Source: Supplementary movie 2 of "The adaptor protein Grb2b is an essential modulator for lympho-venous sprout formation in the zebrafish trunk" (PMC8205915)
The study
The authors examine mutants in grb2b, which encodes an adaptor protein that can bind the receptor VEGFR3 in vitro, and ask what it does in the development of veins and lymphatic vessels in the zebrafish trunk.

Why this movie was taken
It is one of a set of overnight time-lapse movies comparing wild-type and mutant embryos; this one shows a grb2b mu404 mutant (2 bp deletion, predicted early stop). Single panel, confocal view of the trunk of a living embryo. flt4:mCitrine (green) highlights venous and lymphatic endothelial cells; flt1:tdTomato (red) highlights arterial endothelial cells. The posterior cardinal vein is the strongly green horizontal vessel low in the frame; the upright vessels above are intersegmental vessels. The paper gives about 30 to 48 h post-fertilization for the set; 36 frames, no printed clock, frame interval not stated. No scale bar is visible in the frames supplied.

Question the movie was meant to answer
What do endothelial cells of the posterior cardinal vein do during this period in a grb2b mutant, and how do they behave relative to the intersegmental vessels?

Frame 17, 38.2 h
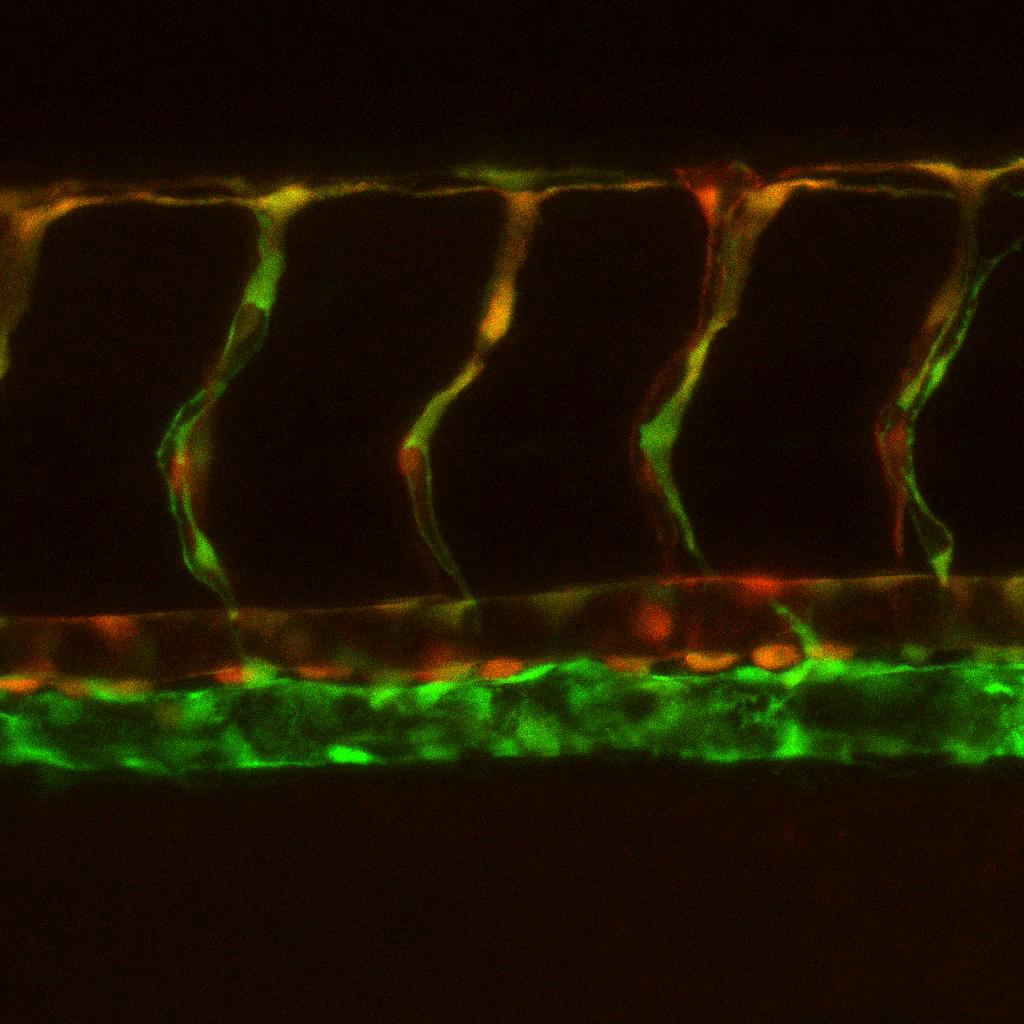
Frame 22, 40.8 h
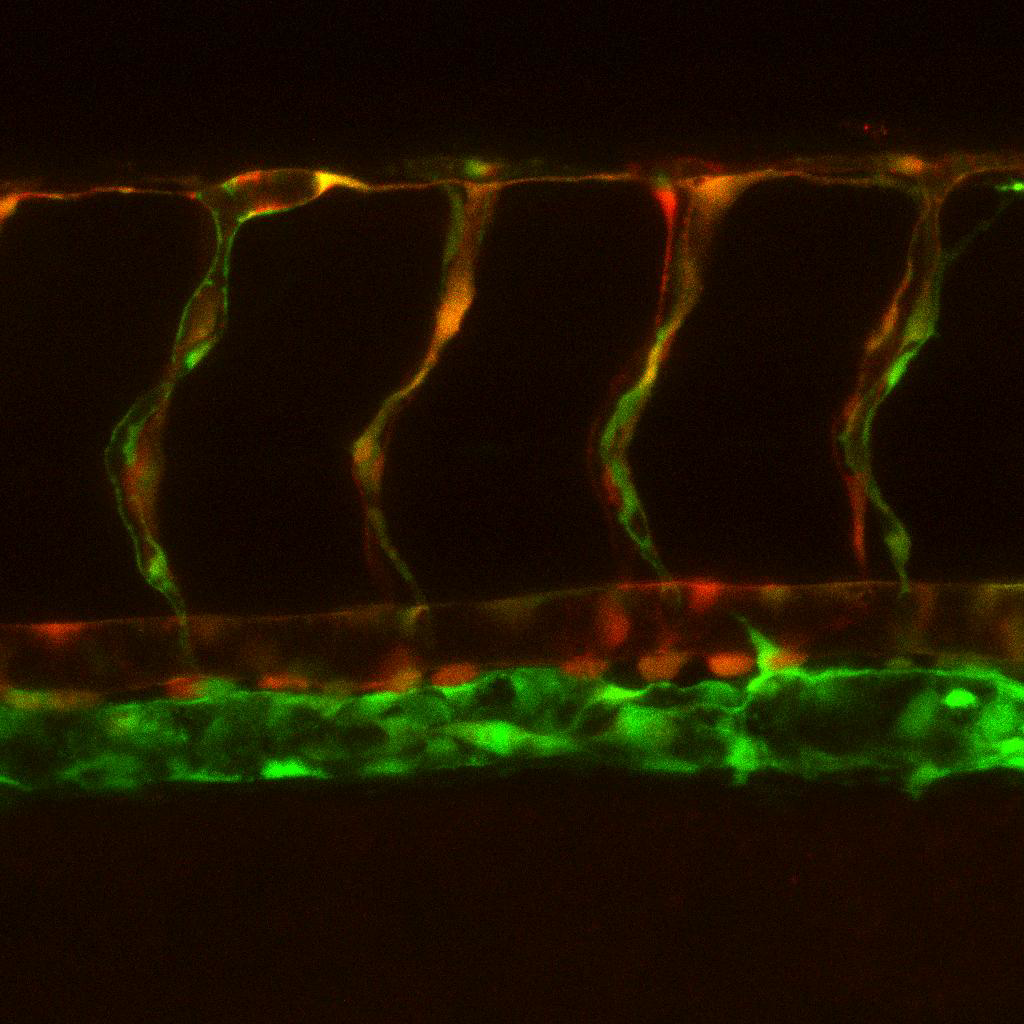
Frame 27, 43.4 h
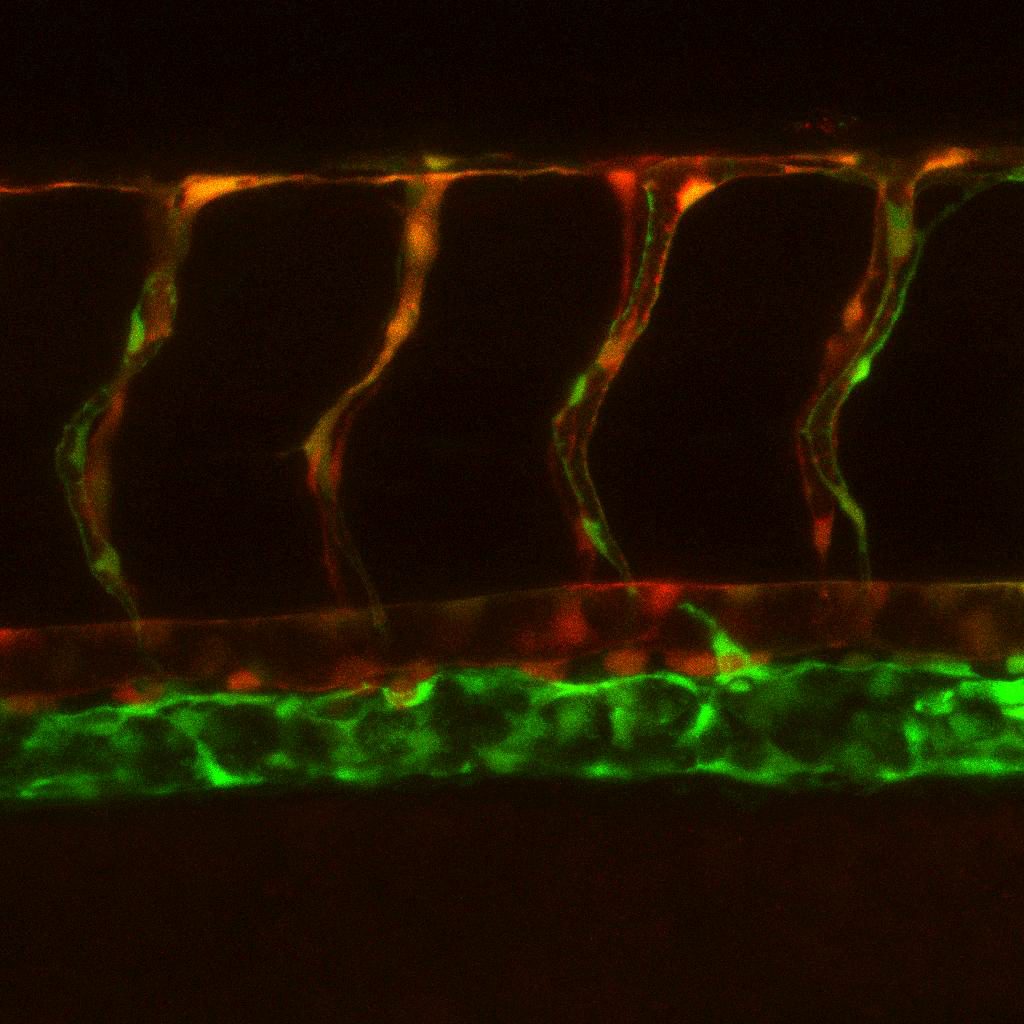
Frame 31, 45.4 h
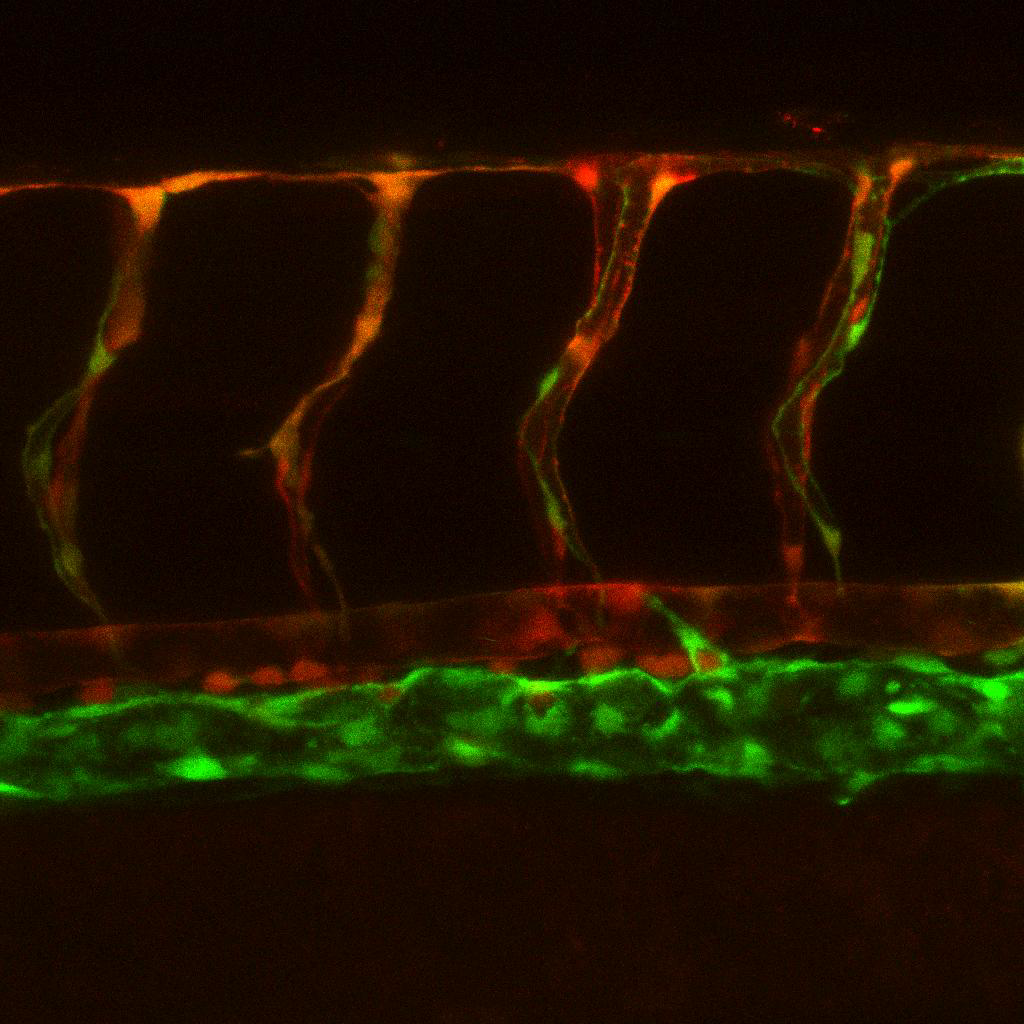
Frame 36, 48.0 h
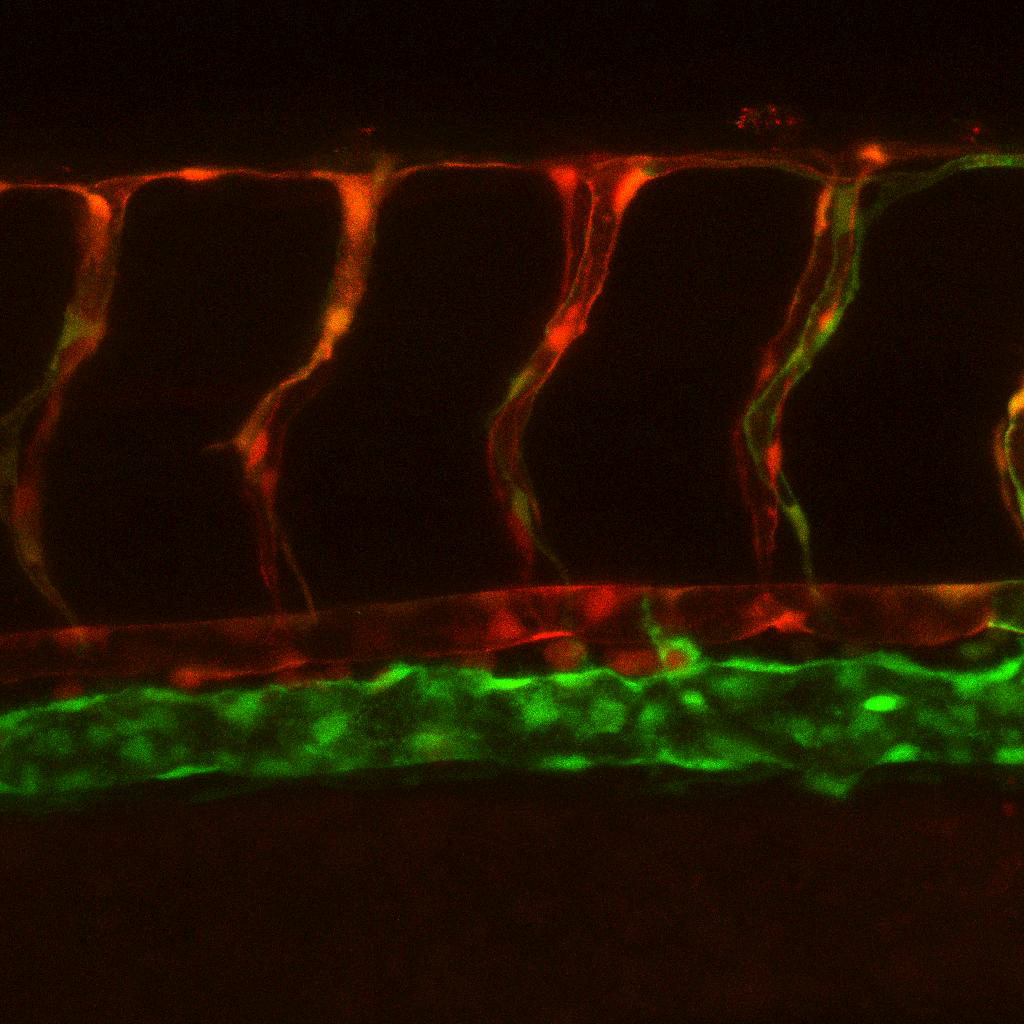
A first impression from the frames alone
The one clear venous sprout extends and withdraws for about 12 h while its cell body never leaves the vein. Seen: a protrusion appears at 36.2 h, stands upright near the aortic roof at 37.7 h, shortens at 38.2 h, wavers, regrows by 41.8 h, retracts at 42.9 h, reaches toward the roof at 44.4-45.4 h and draws back by 48.0 h. The body stays rooted and touches no vessel. Known: wild-type secondary sprouts normally move past the aorta in this window. Inference: the cell can start a protrusion but cannot turn it into cell-body movement, which separates sprout initiation from translocation as steps that may need Grb2b.

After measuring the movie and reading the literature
Mutant vein sprout crosses artery but goes nowhere
In a zebrafish embryo lacking Grb2b, one vein cell holds a protrusion across most of the aorta for hours, lengthening and shortening a little but never joining a vessel, which is the very cell and defect the source paper already shows and names.

In wild-type trunk, cells of the posterior cardinal vein climb past the aorta, touch an intersegmental vessel, and either turn it into a vein or move on as lymphatic precursors. In this grb2b mutant one cell begins that climb and stalls. The evidence is one sprout in one embryo, without nuclear marker or depth.

A green process is faint in frames 12-15 and clear in all 21 frames from 16 to 36. With drift removed, its foot stays in place and its tip lies at 0.66-0.90 of the aortic height. Three sprout-free stretches never exceed 0.35. No vessel connection is seen.

The first reader described repeated shortening and regrowth. Vertical height alone suggested otherwise, but oblique length from a fixed foot supports the sequence at modest size: about 86 to 79 pixels at frame 26, up to 91 by frame 31, and down to about 75 at the end, with the same signs at nine of nine settings. Tilt in depth could cause part of this. The deepest low, frame 23, depends on threshold. The process is never fully withdrawn.

The claim that the body never leaves is too strong. The mass above the vein wall rises early, and ends as a rounded bulge with its foot attached; later growth depends on colour unmixing. Stamped stills suggest roughly 25 minutes per frame, so about 9.5-10 hours rather than 12, although the 34 hpf still fits less well.

In neither of two other movies is there a similar stalled sprout. Wild-type sprouts connect early, by eye; the one clear sprout in the second mutant connects and makes a vein.

The best explanation, untested here, is an abortive sprout under weak Vegfr3 signalling, perhaps with no receptive vessel nearby. The source paper marks this same cell in Fig. 6c'-c''' and says it fails to establish a stable connection. It already separates protrusion without egression from emergence, counted over 184 mutant positions, and argues that leaving the vein for the myoseptum needs more Grb2b. Retracting or slow sprouts are reported in yap1 and sorbs1 mutants. Because over half of mutant positions make no sprout, initiation is impaired too, and a clean split from translocation is not shown.

What is left is a length trace of one sprout, and an untested hint that it surrounds a red aortic-floor cell, which projection overlap explains as well.

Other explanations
1. No receptive ISV, rather than a motility defect. For: paper's Fig. 9b model; dll4 knockdown lets about 86% of mutant ISVs become veins; movie 3's sprout advanced on contact (1 of 1). Against: wild-type sprouts near arterial ISVs detach and form PLs. Untested in this embryo. Can act together with the main explanation; about 0.4 as a contributing cause.
2. Merely late, would progress after 48 hpf. For: sorbs1 mutant sprouts take longer to connect. Against: no net gain in height after f24, late shortening, area not growing after about f28. About 0.1.
3. Length changes are tilt or tip dimness, not retraction. For: angle changes at f16-17 and f34-36; vertical height stays flat; f23 depends on threshold. Against: signs at f26 and f34-36 hold at 9 of 9 settings. About 0.4 for the length changes alone.
4. Drift, saturation or imaging damage. Drift removed, saturation low, neighbouring ISVs keep remodelling; damage not directly tested. About 0.05.
5. The sprout wraps an aortic-floor cell that tethers it: about 0.07, see novel case.

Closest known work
Nearest: PMC8205915 (opened; source paper). Same cell, same failure, same split into protrusion without egression versus emergence; all that is left as new is a per-frame length trace of this 1 sprout.
PMC6516831 (opened in passages; MZyap1 mutants): PCV sprouts thicken, retract, turn ventrally or loop, fewer cells depart; same kind of failure, different gene.
PMC10900589 (opened in passages; sorbs1 mutants): fewer secondary sprouts, slower to reach aISVs; different gene, proposed to act outside Vegfc signalling.
PMC6737902 (opened in passages): normal course, with at least 77.5% of future aISVs transiently connected to a sprout; that contact is missing here.
PMC7904002 (opened in passages; vash1): sprout shape and division defects; different defect.
PMC12702683 (abstract only): tip cells extend and retract before directed migration; brain capillaries, not venous sprouts.

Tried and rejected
My own first rejection of the extension-withdrawal sequence: it rested on vertical tip height and did not survive the oblique-length test at 9 settings, so it is withdrawn. The coarse detector also swings after f24 (0.80, 0.78, 0.64, 0.80, 0.51, 0.81, 0.54 around f24-36); it drops the dim tip, so I use it only against sprout-free stretches.
Later growth of the body: not robust to red unmixing.
Ring search before f26: mostly found the gap between floor cells, and f25 gave no dip.
Movie 1 was not measured with the detector because its vessels slope. In movie 3 the detector did find the connection (0.40 at f14, 0.63 at f17, 0.54 at f18, at least 1.4 at f19), but read 0.88 and 1.02 at f23-24 while the vessel was connected, so it is noisy.

